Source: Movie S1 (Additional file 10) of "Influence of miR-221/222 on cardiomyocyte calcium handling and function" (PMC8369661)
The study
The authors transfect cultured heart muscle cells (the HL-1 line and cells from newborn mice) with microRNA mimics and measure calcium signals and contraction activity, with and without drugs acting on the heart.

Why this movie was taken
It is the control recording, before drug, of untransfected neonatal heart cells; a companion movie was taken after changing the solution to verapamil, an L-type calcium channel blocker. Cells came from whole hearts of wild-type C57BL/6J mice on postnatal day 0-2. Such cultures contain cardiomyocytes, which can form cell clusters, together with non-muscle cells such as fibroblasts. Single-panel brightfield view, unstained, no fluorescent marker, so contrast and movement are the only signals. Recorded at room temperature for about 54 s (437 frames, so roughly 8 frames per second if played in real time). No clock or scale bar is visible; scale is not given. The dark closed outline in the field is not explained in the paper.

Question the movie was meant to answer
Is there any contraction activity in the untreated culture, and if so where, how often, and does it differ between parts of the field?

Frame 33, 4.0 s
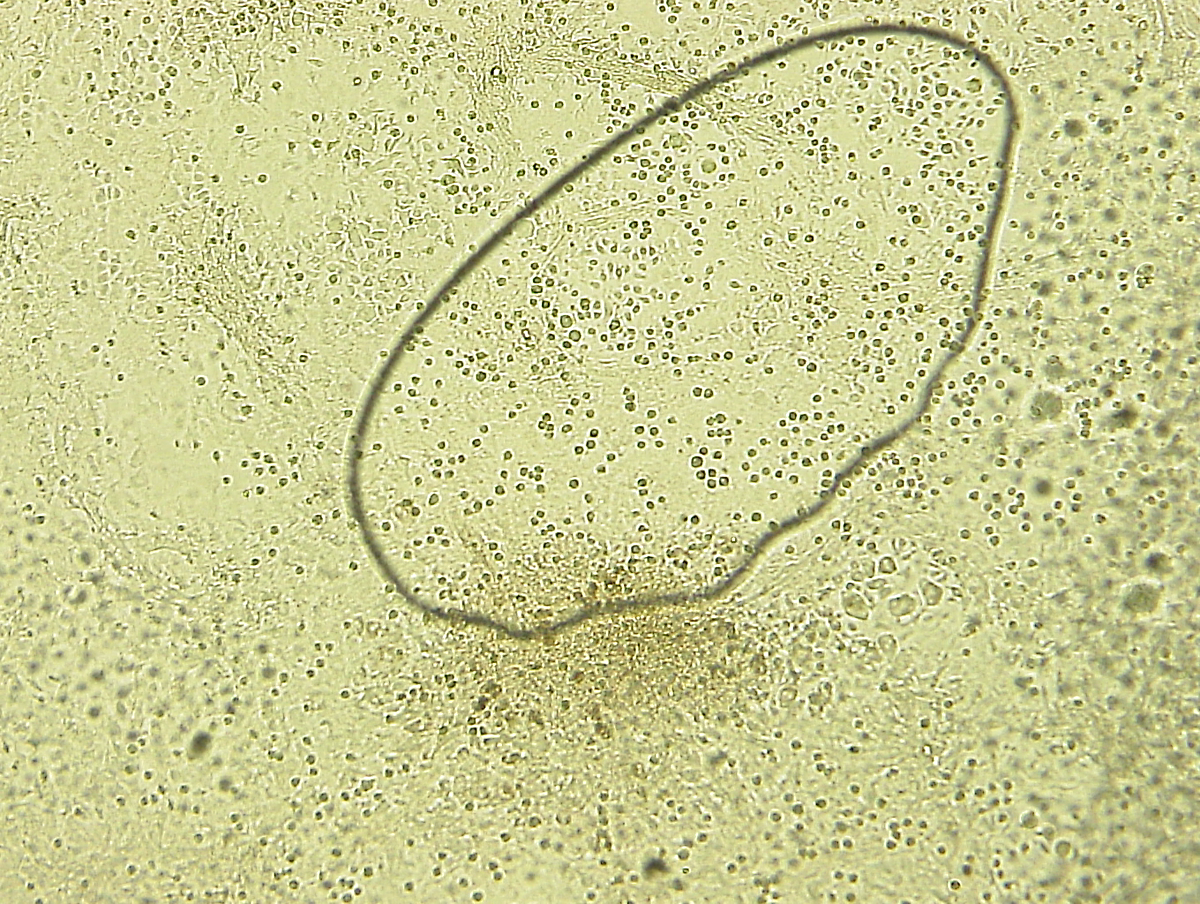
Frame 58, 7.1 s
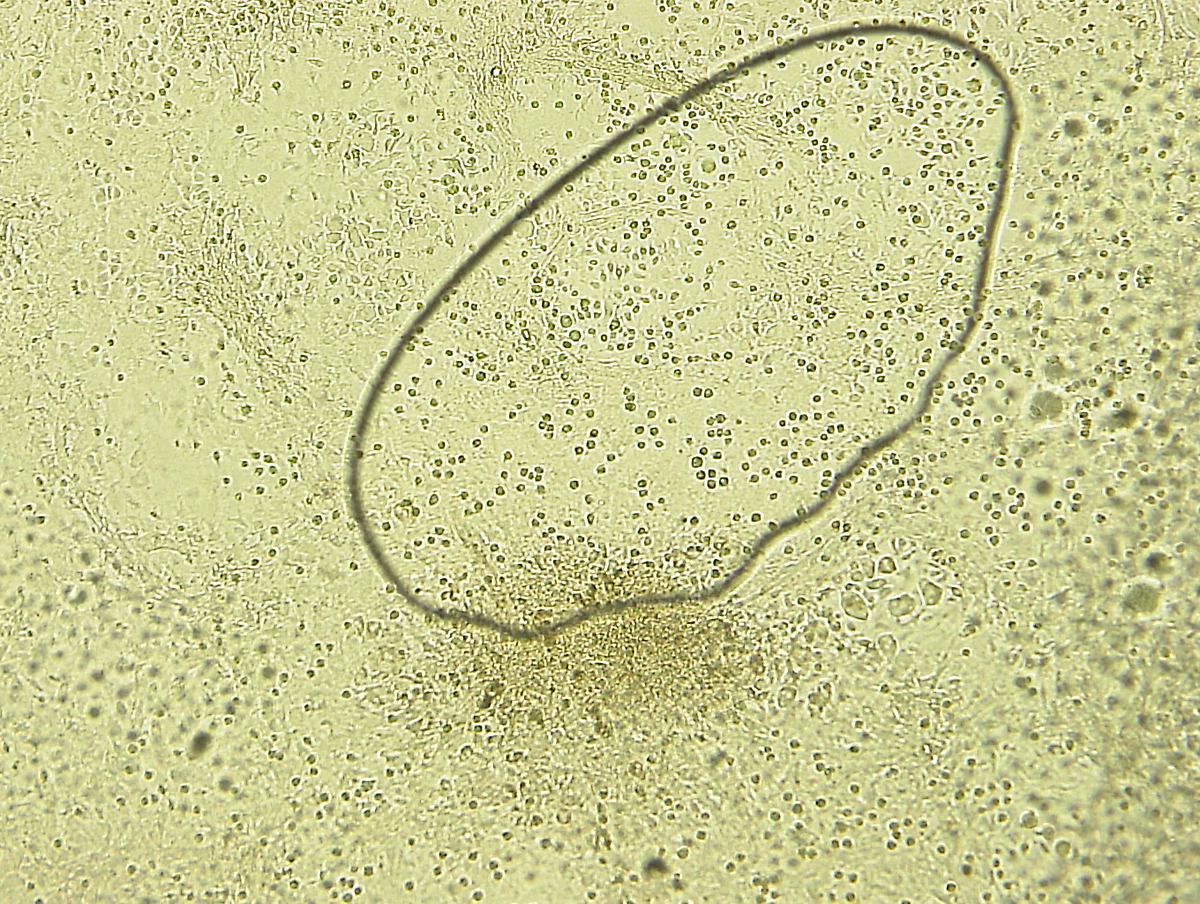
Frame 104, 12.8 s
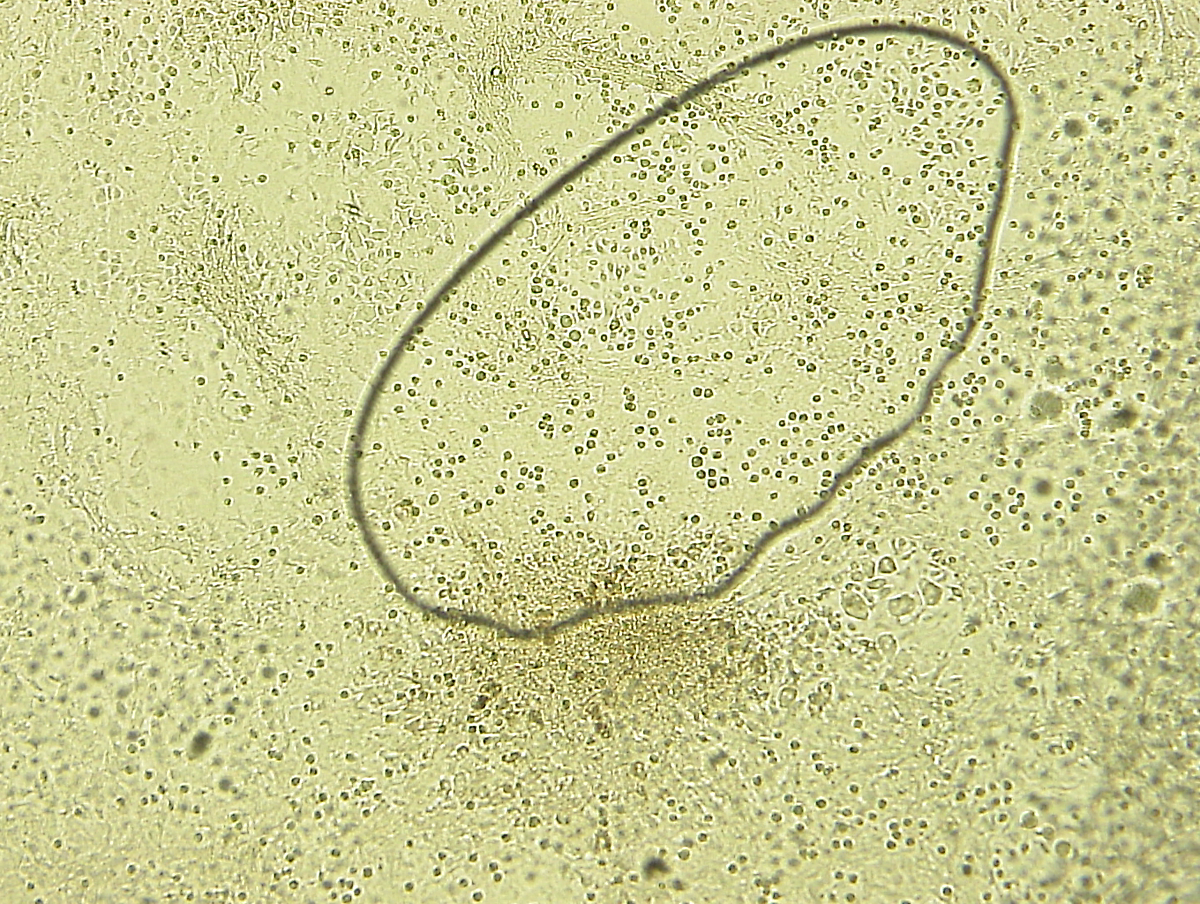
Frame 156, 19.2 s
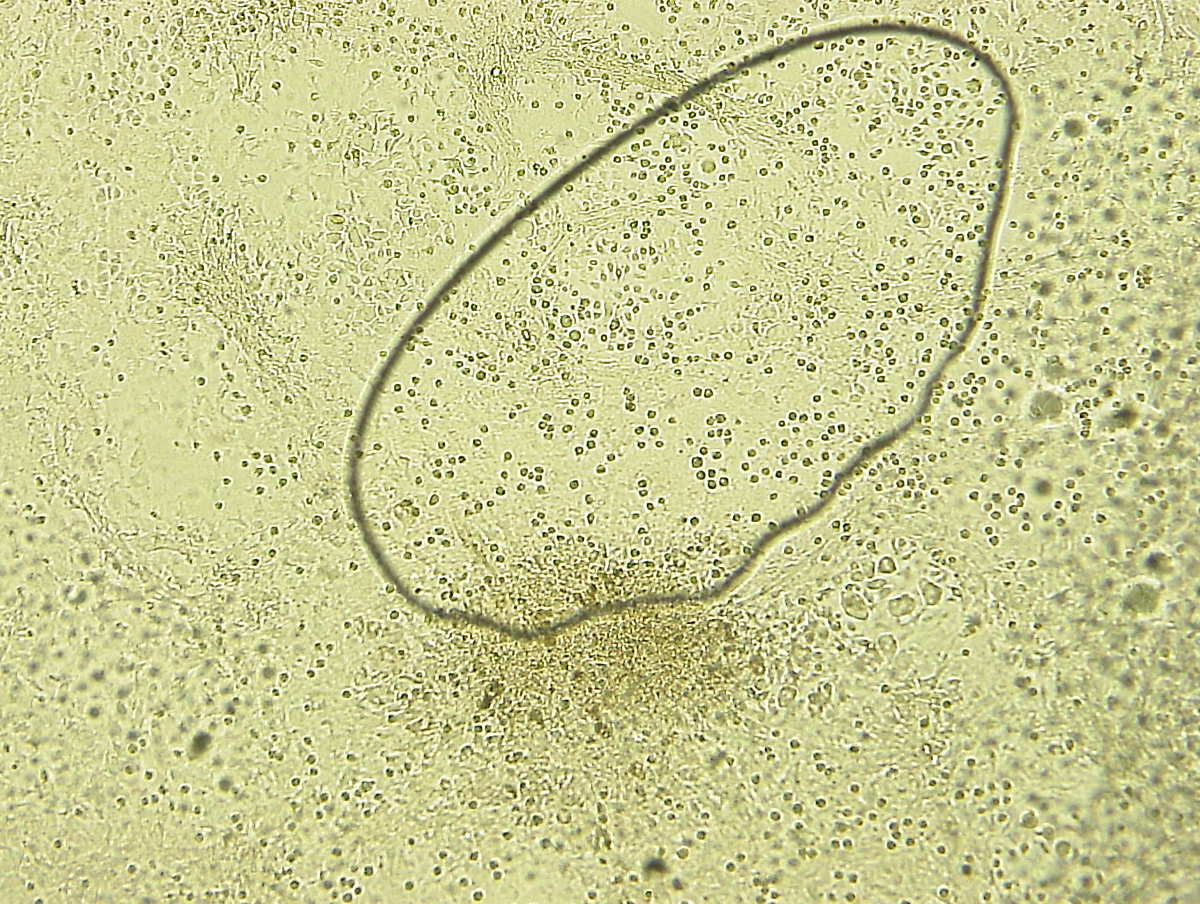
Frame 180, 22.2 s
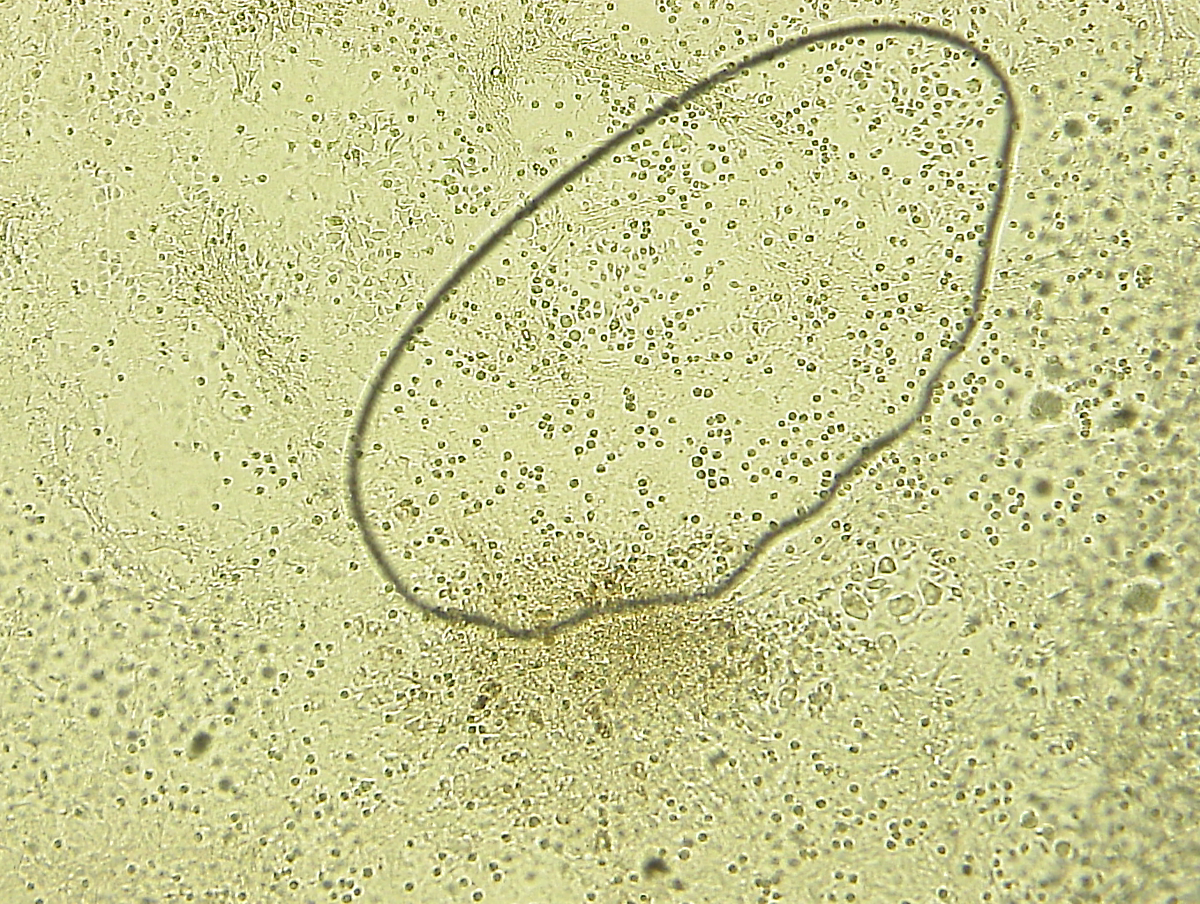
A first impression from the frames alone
Extra beats in the close pairs appear to reset the cluster's pacemaker. Notes timings: the twelve second-of-pair beats come 0.25-0.5 s after the first. The next beat then follows at 1.1-1.6 s (mean about 1.3 s), nearly the same as the mean of intervals not touching a pair (also about 1.3 s). A protected, undisturbed pacemaker would give either a full compensatory pause (over 2 s) or an interpolated beat (the rest of the cycle, about 0.9 s). Resetting suggests that the extra excitation invades the pacemaker cells or arises in them, as in an echo, a local re-entry or a triggered after-depolarisation. A source that never reaches the pacemaker is less likely. Intervals also fall into two groups, 0.25-0.5 s and mostly 1.1-1.9 s, with one at 0.8 s, so the pairs look like a distinct event and not the tail of a noisy rhythm. The mechanism is a guess; only shortening is seen.

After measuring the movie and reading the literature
Extra heartbeats restart a cultured cluster's beat clock
In one untreated dish of newborn mouse heart cells, the main cluster beat twice within half a second on twelve occasions, and every time the next beat came about one ordinary interval after the second beat, as if that beat had restarted the clock.

Not testable first: brightfield at 8 frames/s gives no voltage, no calcium and no imposed stimuli, so what causes the second beat, and where, is open. Figure S1 could not be displayed.

The cluster at the lower edge of the outline (ROI 1) contracts inward as one body. An automatic trace finds 49 beats in 54 s and twelve close pairs. Coupling is 0.25-0.50 s; one other interval is 0.74 s and the rest are 1.1-1.9 s. Eleven of twelve second beats are full twitches; the last is weak in the clump but clear in its satellites.

The next beat comes 1.37 s after the second beat, against 1.35 s for intervals away from pairs. In 12 of 12 pairs this is nearer to a reset than to a compensatory pause or an interpolated beat. The first reader's timing argument therefore holds. The slope of pause on coupling is flat but too imprecise to decide anything alone (95% -0.92 to 0.77).

Follower tissue gives a second test. Area R and ROI 10, in the upper field, follow the clump but show no fresh contraction at any of 11 traced second beats, while satellites contract at 10 and 11 of 11. Two of the R cases are ambiguous because R contracted late. R's next beat is nevertheless postponed: 1.73 s across a pair against 1.28 s otherwise (8 vs 16 intervals, p=0.0003). Only 3 of 8 exceed the longest ordinary interval, so the mean shifts without separating. I infer that the shared rhythm restarts, not only the clump's motion.

Mechanism is undecided. ROI 6 and an independently beating spot in the clump do not precede second beats more than chance; ROI 8 does so in one of three windows at p=0.054, uncorrected. R lags the clump in all 11 pair-opening beats, which fits an echo, but also in 14 of 23 plain beats. Under verapamil the same clump still makes close beats without visible motion of the upper areas, so upper-field contraction is unnecessary; group size there depends on threshold. A pacemaker that itself fires twice would look the same.

Close beats recur in 1 of 3 other movies, and that is the same dish; neither 37 °C control has them. The paper's passages and figures viewed report beat counts, not pairs. Resetting of beating clusters is established with imposed stimuli (PMC12900431), and irregular short intervals in murine cultures are known. What remains new is a spontaneous instance, one dish, twelve pairs.

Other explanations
(1) Protected pacemaker, full compensation: nearest prediction for 0 of 12 pairs. 0.04. (2) Interpolated beat: nearest for 0 of 12; shortest post-pair interval 1.11 s. 0.03. (3) Relaxation phase or sampling artefact: excluded for 11 of 12 by amplitude and return towards rest; 423 is doubtful in the clump alone. 0.02. (4) A fast neighbour triggers the second beats. Shift-permutation tests over 11 second beats: ROI 6 4 hits vs 4.7 expected (p=0.78); inner lower-left spot 1 vs 4.3 (p=0.99); ROI 8, 0-1 frame before, 4 vs 4.1 (p=0.67), but 1-2 frames before, 7 vs 4.1 (p=0.054, uncorrected for 9 tests). ROI 8 is therefore a weak remaining lead. Regressing out clump motion may hide neighbour beats that coincide with the clump, notably at the inner spot. 0.1; it would still be a reset. (5) Echo through the upper field: R lags the clump in 11 of 11 pair-opening beats (lags 0.38-0.83 frame) but also by more than 0.3 frame in 14 of 23 plain beats (p=0.003 by rank test); time and elastic pulling confound it, and close beats persist under verapamil without visible R/10 motion coupled to the clump. 0.1. (6) Programmed double firing of the pacemaker cells: not separable, included in the best explanation.

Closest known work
Nearest opened: PMC12900431 (by passages). Single light stimuli to 6 spontaneously beating human stem-cell heart spheroids give phase response curves; early stimuli have negligible effect on, or increase, the cycle length, and the rhythm re-establishes with a shifted phase, consistent with earlier animal work. Same: a perturbation early in the cycle delays the next beat of a cultured cluster. Differs: imposed stimuli, human cells, full curve and voltage; here spontaneous pairs in mouse, seen by motion only. PMC9541716 (by passages): murine cultures with sequences of short intervals, longer pauses and shifting origins; no reset analysis seen. PMC4452796 (by passages): rat monolayers with variable intervals, pauses between bursts of faster beats, and reentry. PMC8802108 (by passages): drug-induced arrhythmic events, no coupling/return analysis seen. Not available: PMC21500 and PMC1281002. Left as new: only that naturally occurring pairs in this mouse culture show reset timing, with follower areas that skip the second beat yet are delayed.

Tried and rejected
Slope of pause on coupling as a decisive test: too imprecise. Delayed R as the condition for a pair: present in 11 of 11 openers but also in most plain beats. Triggering by ROI 6 or the inner spot: no excess; ROI 8 borderline in one of three windows. Leads/lags of ROIs 7 and 9: no difference. Pause scaling with burst length under verapamil: none (rho 0.21 to -0.15); gap lengthening with time only at the lowest threshold (rho 0.71; 0.22-0.28 otherwise). Verapamil group sizes depend on threshold (16 to 42 close intervals) and only every second frame was kept, so no claim of an increase.

